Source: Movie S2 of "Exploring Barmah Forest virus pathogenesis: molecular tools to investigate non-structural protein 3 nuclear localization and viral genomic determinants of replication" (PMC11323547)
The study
The authors build an infectious cDNA clone of Barmah Forest virus (BFV), a mosquito-borne alphavirus, and use it to make viruses with point mutations or a fluorescent marker, which they test in mammalian cells, mosquito cells and mice.

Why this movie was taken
It follows live Vero-E6 (monkey kidney) cells infected at an MOI of 1.0 with BFV K1651D-P3mCh. In this virus mCherry is inserted into the viral non-structural protein nsP3, so red reports nsP3-mCherry made in infected cells. nsP3 also carries one substitution, K1651D (lysine to aspartate), in a software-predicted protein-sorting signal. A companion movie shows the virus without this substitution. Left panel: mCherry fluorescence (red). Right panel: greyscale image, apparently transmitted light of the same field (not stated in the paper). There is no nuclear stain. Widefield imaging system, 37°C, one image every 30 min; the printed clock runs from 5.5 h to 24.5 h. Scale bar 100 µm.

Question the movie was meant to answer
When does the nsP3-mCherry signal appear in cells infected with the mutant virus, how is it distributed within them, and does this change over time?

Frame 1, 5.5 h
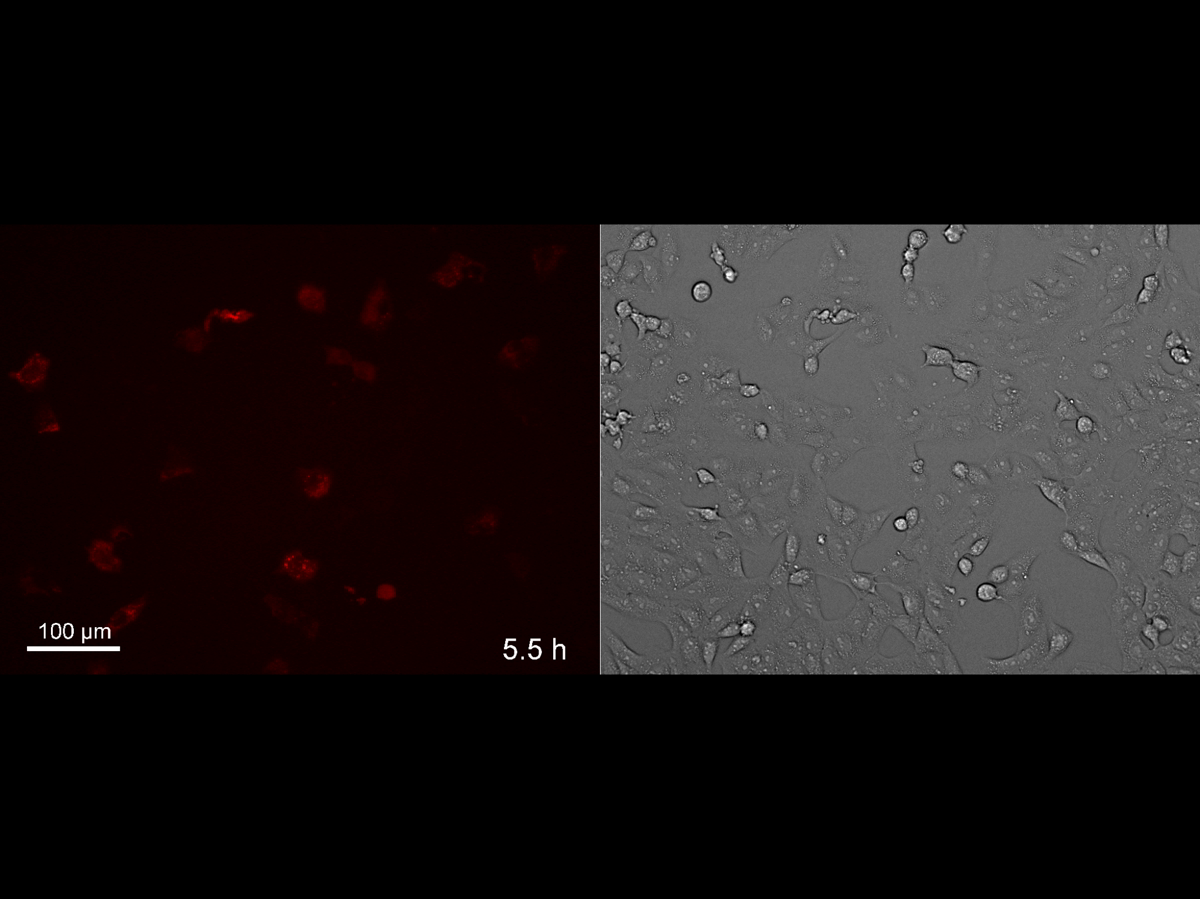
Barmah Forest virus has begun making its replication proteins in a minority of these Vero cells. In alphaviruses generally, the incoming RNA genome is translated directly into a non-structural polyprotein, which is cleaved into nsP1-4. These proteins build membrane-bound RNA replication complexes, and nsP3 also gathers in cytoplasmic granules with host proteins such as G3BP. Because mCherry is built into nsP3, its signal reports accumulated viral protein, not virus particles. BFV nsP3 also carries a predicted nuclear localization signal, and part of it enters the nucleus of transfected cells [PMC7905232]. K1651D reverses a charge in a predicted sorting signal, possibly this one, so the cell compartment matters as much as the timing.

Roughly twenty to twenty-five cells already show weak nsP3-mCherry, so their expression began before filming. Most of the monolayer is still dark, although an MOI of 1.0 would nominally infect about 63% of cells; the rest are uninfected or below detection. In several positive cells nsP3 is cytoplasmic and surrounds a dimmer area where transmitted light shows a nucleus with its nucleoli, so K1651D nsP3 does not concentrate in the nucleus. Several contain bright puncta, possibly early granules or replication sites; others look diffuse. One rounded cell is filled evenly, as expected if it is in mitosis and has no nuclear envelope. Most cells remain spread and attached, and many rounded cells lack signal, so rounding cannot yet be blamed on infection.

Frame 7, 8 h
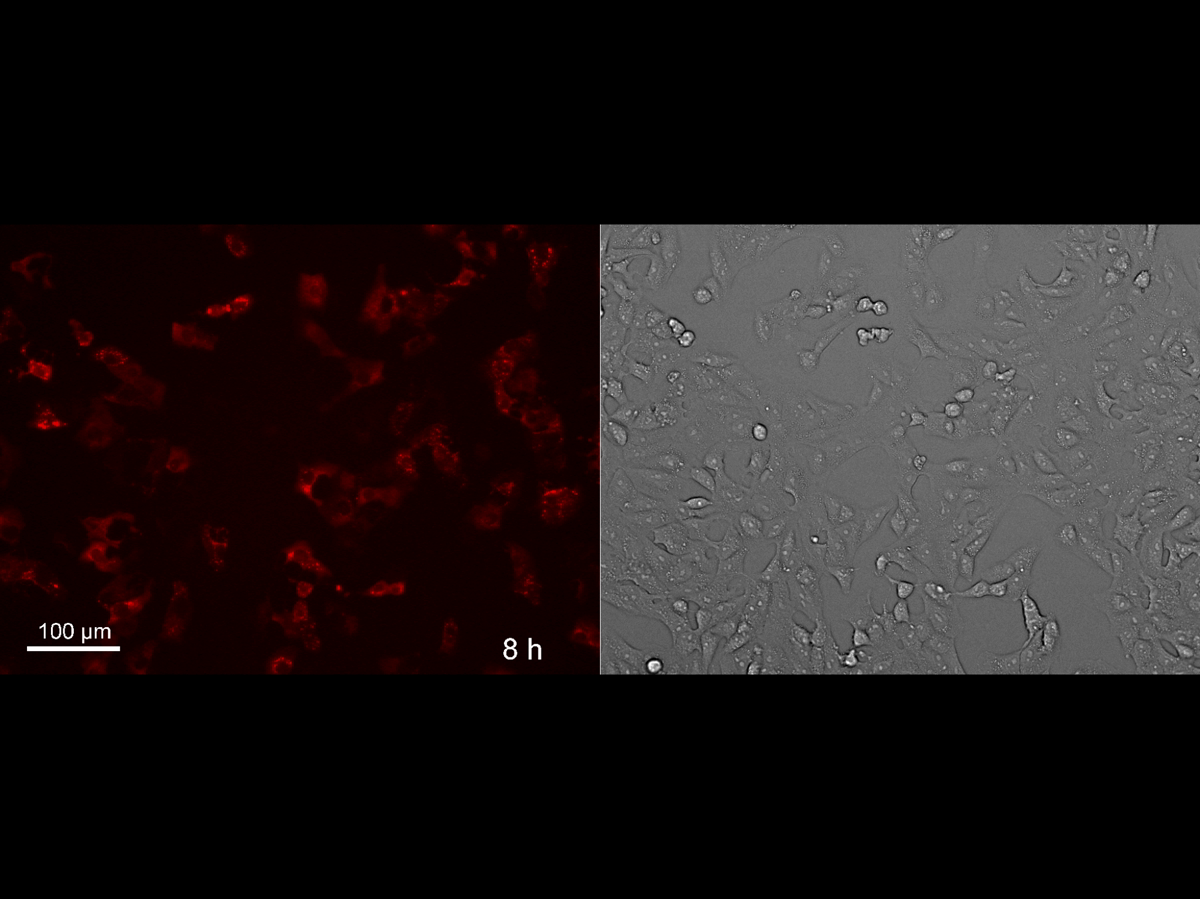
Viral protein synthesis is ramping up in cells that were already infected and becoming detectable in many others. Early positive cells brighten while neighbours cross detection one after another, so positive cells have about doubled by 8 h and the area they cover has grown about fourfold. This staggered onset probably reflects differences in virus entry and early replication; newly released virus could contribute, but spread cannot be separated from late first-round expression here.

nsP3-mCherry is also becoming more punctate. Cells in a curved group are faint and mostly diffuse at 6-6.5 h, then fill with cytoplasmic puncta by 7.5-8 h, whereas others nearby are granular almost as soon as they appear. Several equally bright cells stay diffuse, so abundance alone does not seem to set granule formation. K1651D nsP3 can therefore still assemble into foci, whether host-protein granules or replication sites.

Infected cells still divide. Three nsP3-positive cells round up and become pairs at about 6, 7.5 and 8 h, as do two cells without clear signal. While an infected cell is round, nsP3 fills it evenly, fitting loss of the nuclear envelope; its daughters soon show dim nuclei again, and puncta reappear in their cytoplasm. K1651D nsP3 that has mixed with the mitotic nucleus is therefore not retained there afterwards.

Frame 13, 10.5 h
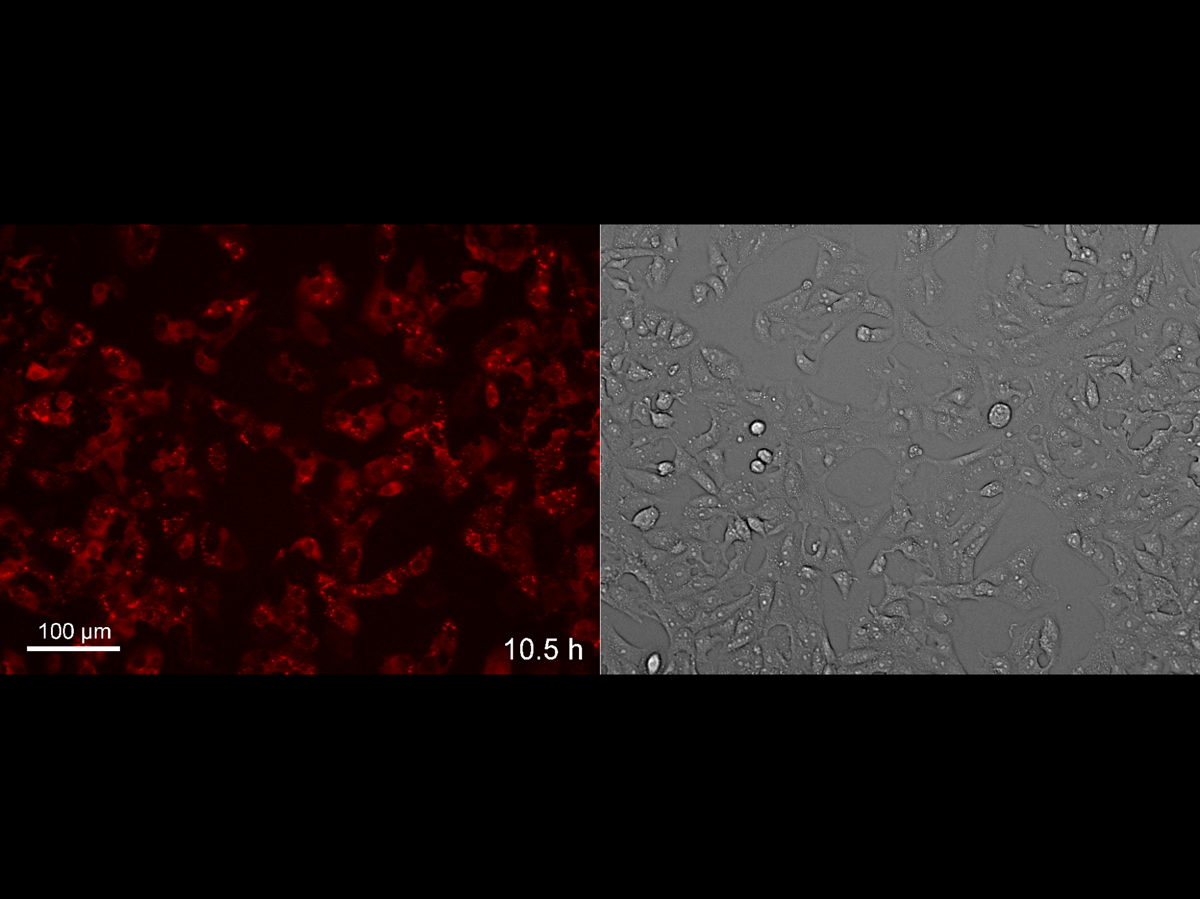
Nonstructural protein expression is now spreading through much of the monolayer, and K1651D nsP3 is increasingly condensing into discrete foci. Neighbours keep crossing detection between 8 and 10.5 h, so late first-round expression, possibly with second-round infection, is filling areas that were dark. Two adjacent, mostly diffuse cells acquire many puncta around 9.5-10.5 h, whereas a cell already granular at 8 h keeps its foci. These assemblies therefore seem to persist at the population level, although individual puncta cannot be tracked at 30 min spacing. Several cells remain mainly diffuse, so cells probably move through this transition at different times, or some never make it. In both patterns nsP3 surrounds dimmer nuclei.

Infection has not yet caused general cell collapse. One large nsP3-positive cell is still spread at 9 h, with puncta ringing a dim nucleus. By 9.5 h it is round and nsP3 fills it evenly, with no foci and no visible nucleus, and it stays so at 10.5 h. This fits mitotic rounding, in which nucleus and cytoplasm mix and the foci disperse, as in the infected cells that divided earlier. Blur through a thick cell could also hide foci, and early cytopathic rounding is possible.

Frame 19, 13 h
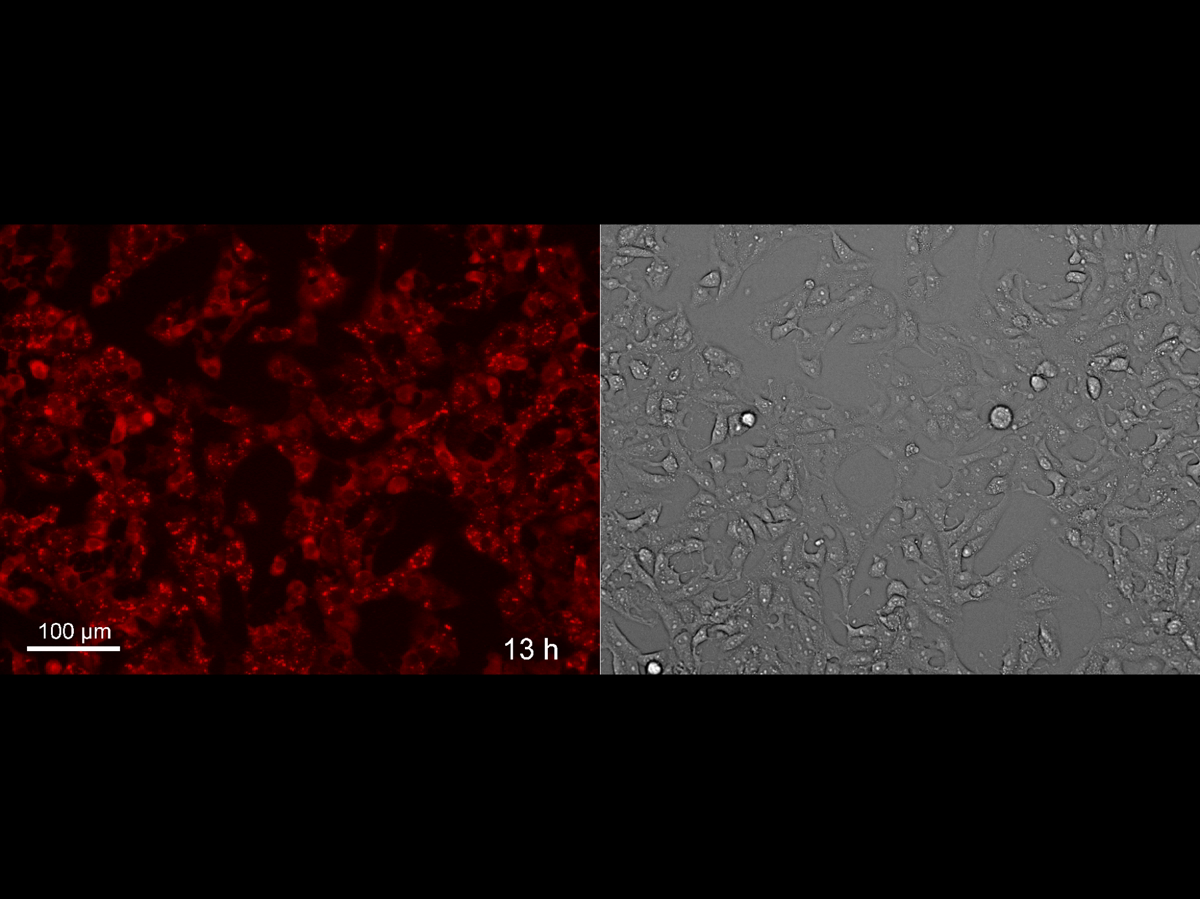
Most of the monolayer is now making viral replicase protein, and clustering into many cytoplasmic foci is the commonest fate of K1651D nsP3. Dark areas keep filling between 10.5 and 13 h, including a crowded group of cells that turns granular around 11.5-12 h. By now second-round infection is plausible, because alphavirus release often begins within several hours, but this marker cannot show it. Granular cells stay granular, with many scattered foci rather than one large aggregate. A very bright cell and several weaker neighbours remain diffuse around dark nuclei, again separating expression level from clustering.

The cells largely tolerate this load and stay attached. Two paired rounded cells flatten by 11.5 h, as daughters do after division. Another refractile cell, without clear nsP3 earlier, glows intensely from 12.5 h; late infection of a compact cell could explain this, as could autofluorescence from dying. The large nsP3-positive cell that rounded at 9.5 h is still round at 13 h and slowly brightens without dividing or regaining clear foci. Three and a half hours is long for a normal mitosis, so mitotic arrest or injury is possible.

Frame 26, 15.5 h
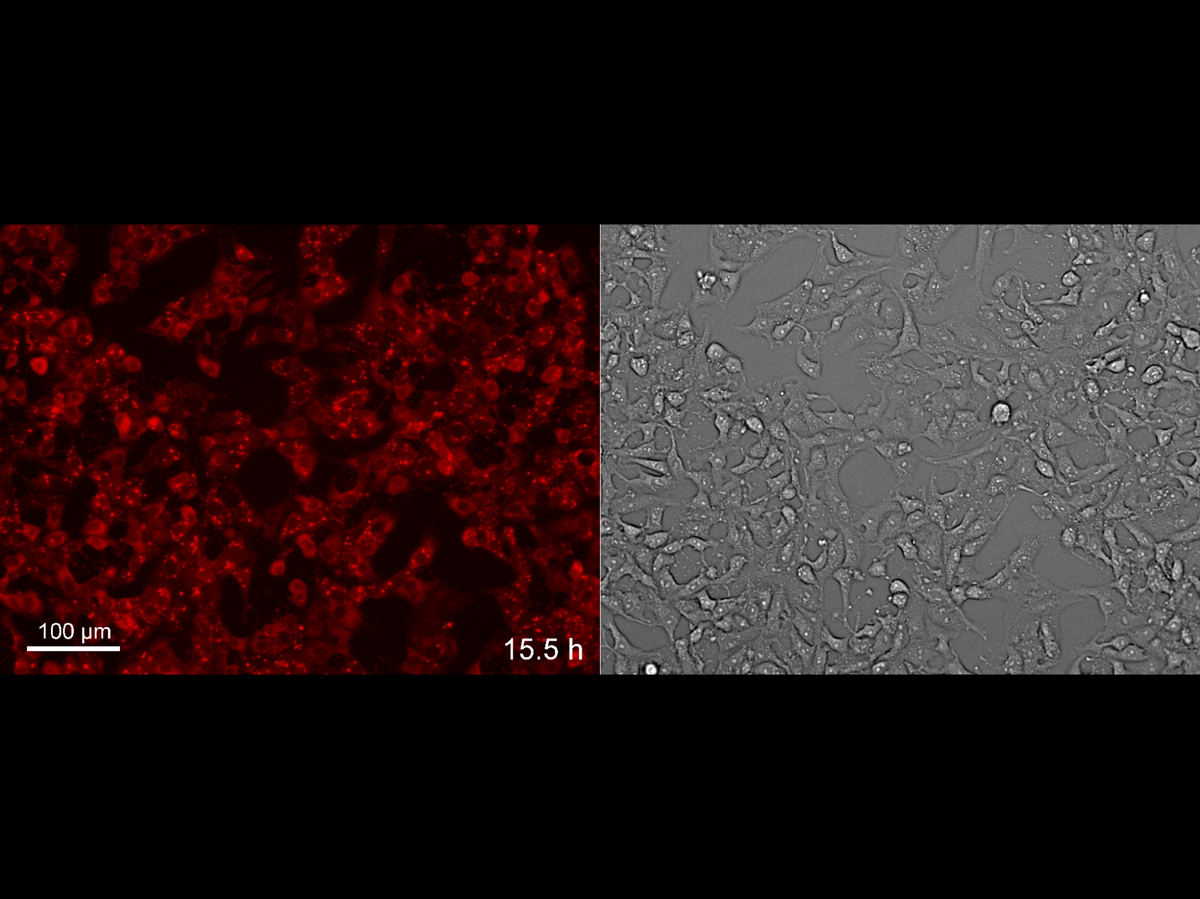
Infection has moved from spreading through the monolayer to accumulating protein within it, and the first signs of cell injury are appearing. Diffuse nsP3-mCherry rises between and around the foci as synthesis continues, and the large areas still dark mostly match cell-free gaps, leaving few cells to recruit. The rise is already slowing: by 15.5 h the field has nearly stopped gaining signal from one frame to the next. Granular cells stay granular. Their foci shift position, and some look coarser, perhaps through fusion or growth, but separate granules cannot be followed. A few compact cells keep smooth signal around a dark nucleus for the whole interval, so for them the diffuse state is lasting, not just a brief stage before clustering.

More cells now look compact, and a first infected cell dies visibly. This granular nsP3-positive cell rounds by 13.5 h. A neighbour with a visible nucleolus contracts beside it at 14 h and spreads again, so the pair is not a division. The first cell distorts at 15 h and is a blebbed cluster by 15.5 h, suggesting apoptosis-like death. By contrast, the refractile, intensely nsP3-positive cell seems to settle among its neighbours, becoming spindle-shaped and attached by 14 h, so it is more likely a live infected cell than a dying one. The long-rounded cell shrinks slightly and turns irregular at 15.5 h. Most cells remain attached, and without an uninfected control these deaths cannot be assigned to virus.

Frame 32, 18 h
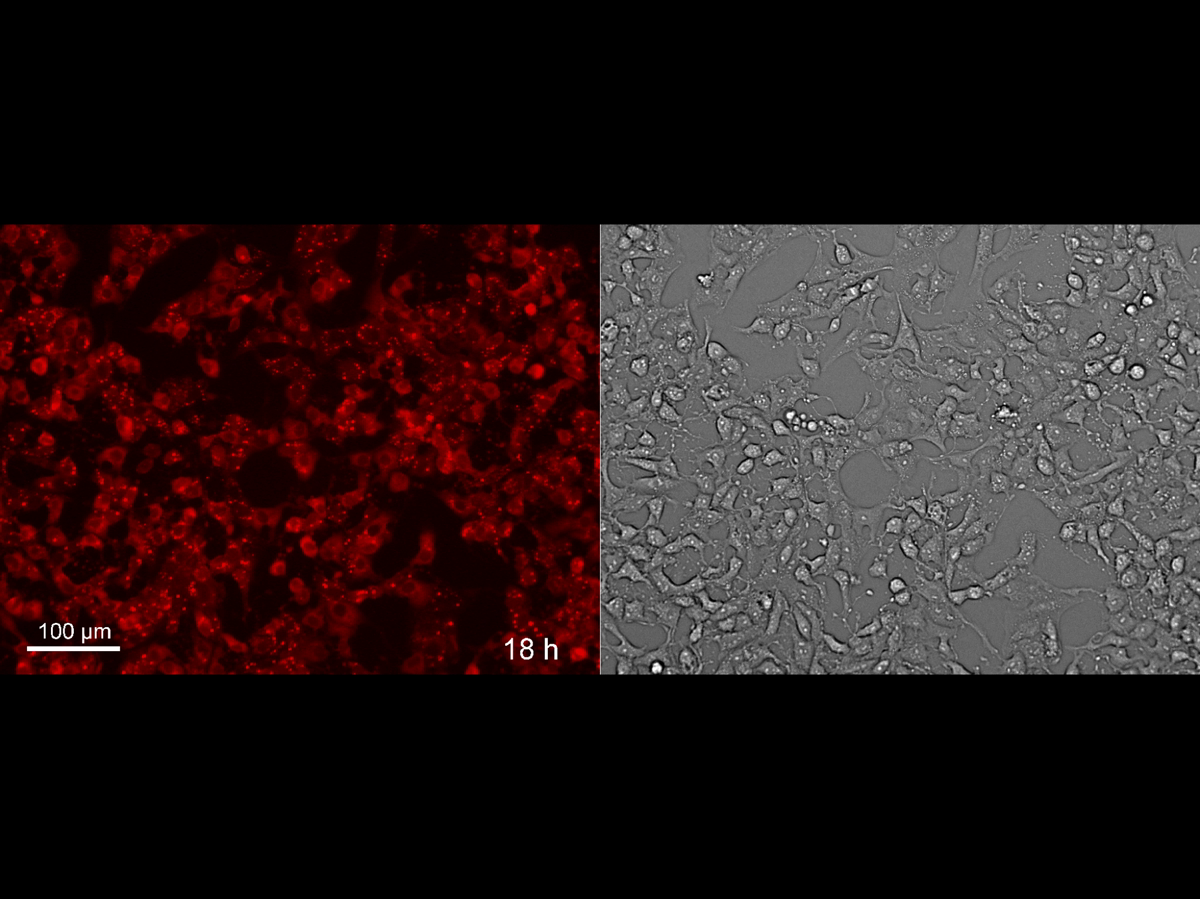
The infection has reached a plateau of viral protein while more cells begin to fail. Overall nsP3-mCherry rises by only a few percent over these 2.5 h, so synthesis, loss and bleaching may be roughly balanced. K1651D nsP3 keeps its two patterns: most positive cells hold many scattered foci, and compact cells with smooth cytoplasmic signal persist among them. There is no general dissolution or merging of foci.

Two smooth, nsP3-positive cells shrink and brighten by 16-17 h, and the dark nuclear area of one disappears. That cell blebs at 16-16.5 h and then condenses into a small refractile body, as in apoptosis; the other also stays compact. Such rapid brightening probably reflects protein concentrated in a smaller, thicker cell rather than a burst of synthesis.

The long-rounded nsP3-positive cell blebs by 16.5 h and leaves fragments, about seven hours after rounding and without having divided. This favours arrest followed by death over normal mitosis. By 18 h another site, where a compact cell still held nsP3 foci at 17.5 h, breaks into refractile bodies, consistent with apoptosis. Dying cells are thus infected, but neither of these two was especially bright, so death does not simply follow nsP3 abundance. Most cells remain attached.

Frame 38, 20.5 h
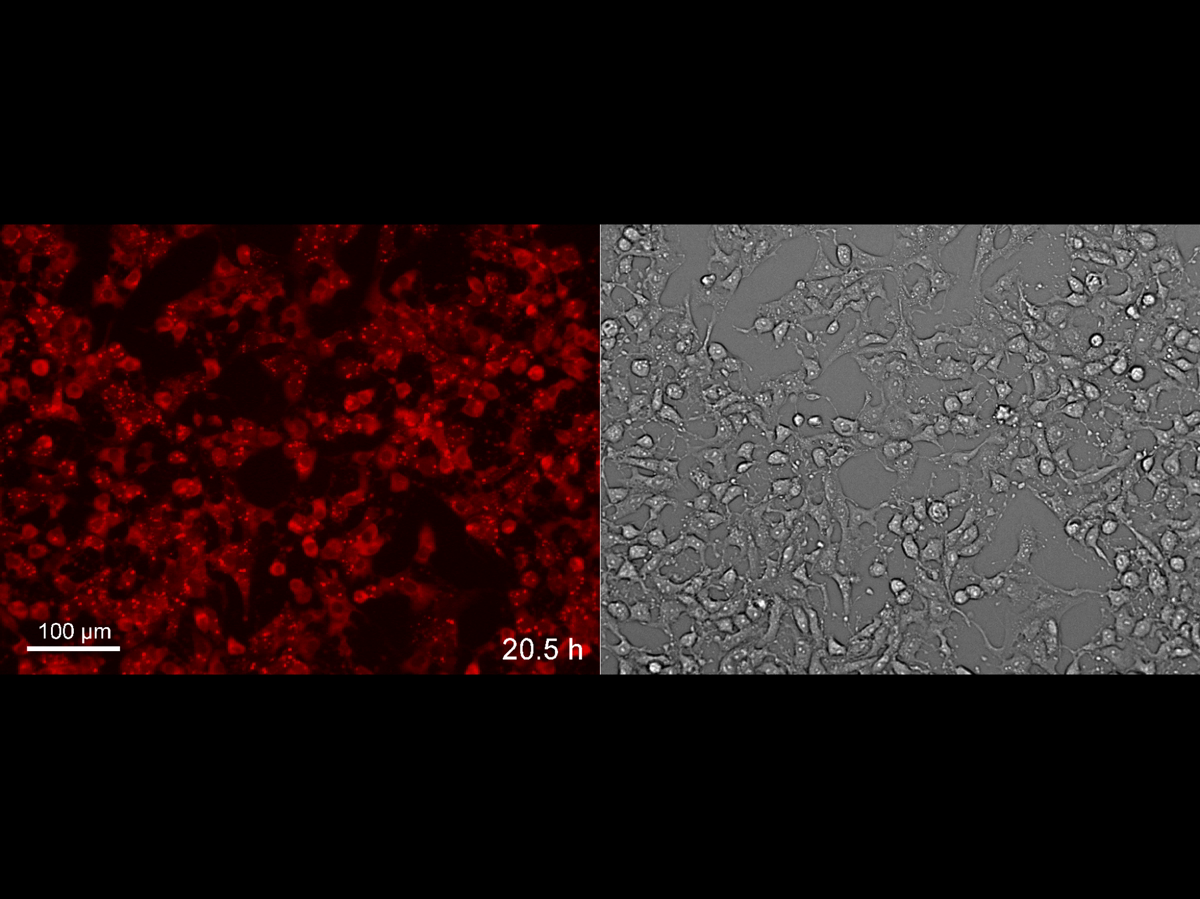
The monolayer is shifting from tolerating viral protein to gradual contraction. Overall nsP3-mCherry stays near its plateau, but more positive cells draw in their edges and become compact between 18 and 20.5 h, opening dark space between neighbours. This is probably cytopathic effect: in alphaviruses generally, host shutoff and replication stress undermine adhesion and survival. Without an uninfected control, culture or imaging stress remains possible.

Contraction now includes granular cells as well as smooth ones. Several keep bright K1651D nsP3 foci while they shrink, so losing shape does not require dissolving these assemblies. Their foci lie closer together, and their diffuse signal looks brighter, as expected when the same protein occupies a smaller, thicker cell.

Death goes further. One spread granular cell blebs at 19 h and by 19.5 h is a compact body in which nsP3 forms a bright, nearly uniform mass. The row of refractile bodies gathers into two compact bodies by 19.5-20 h, and both hold even nsP3 signal, so at least part of this material is cell remnant that rounds up in place rather than detaching. Most cells remain attached, so this is slow, uneven decline, not synchronous lysis.

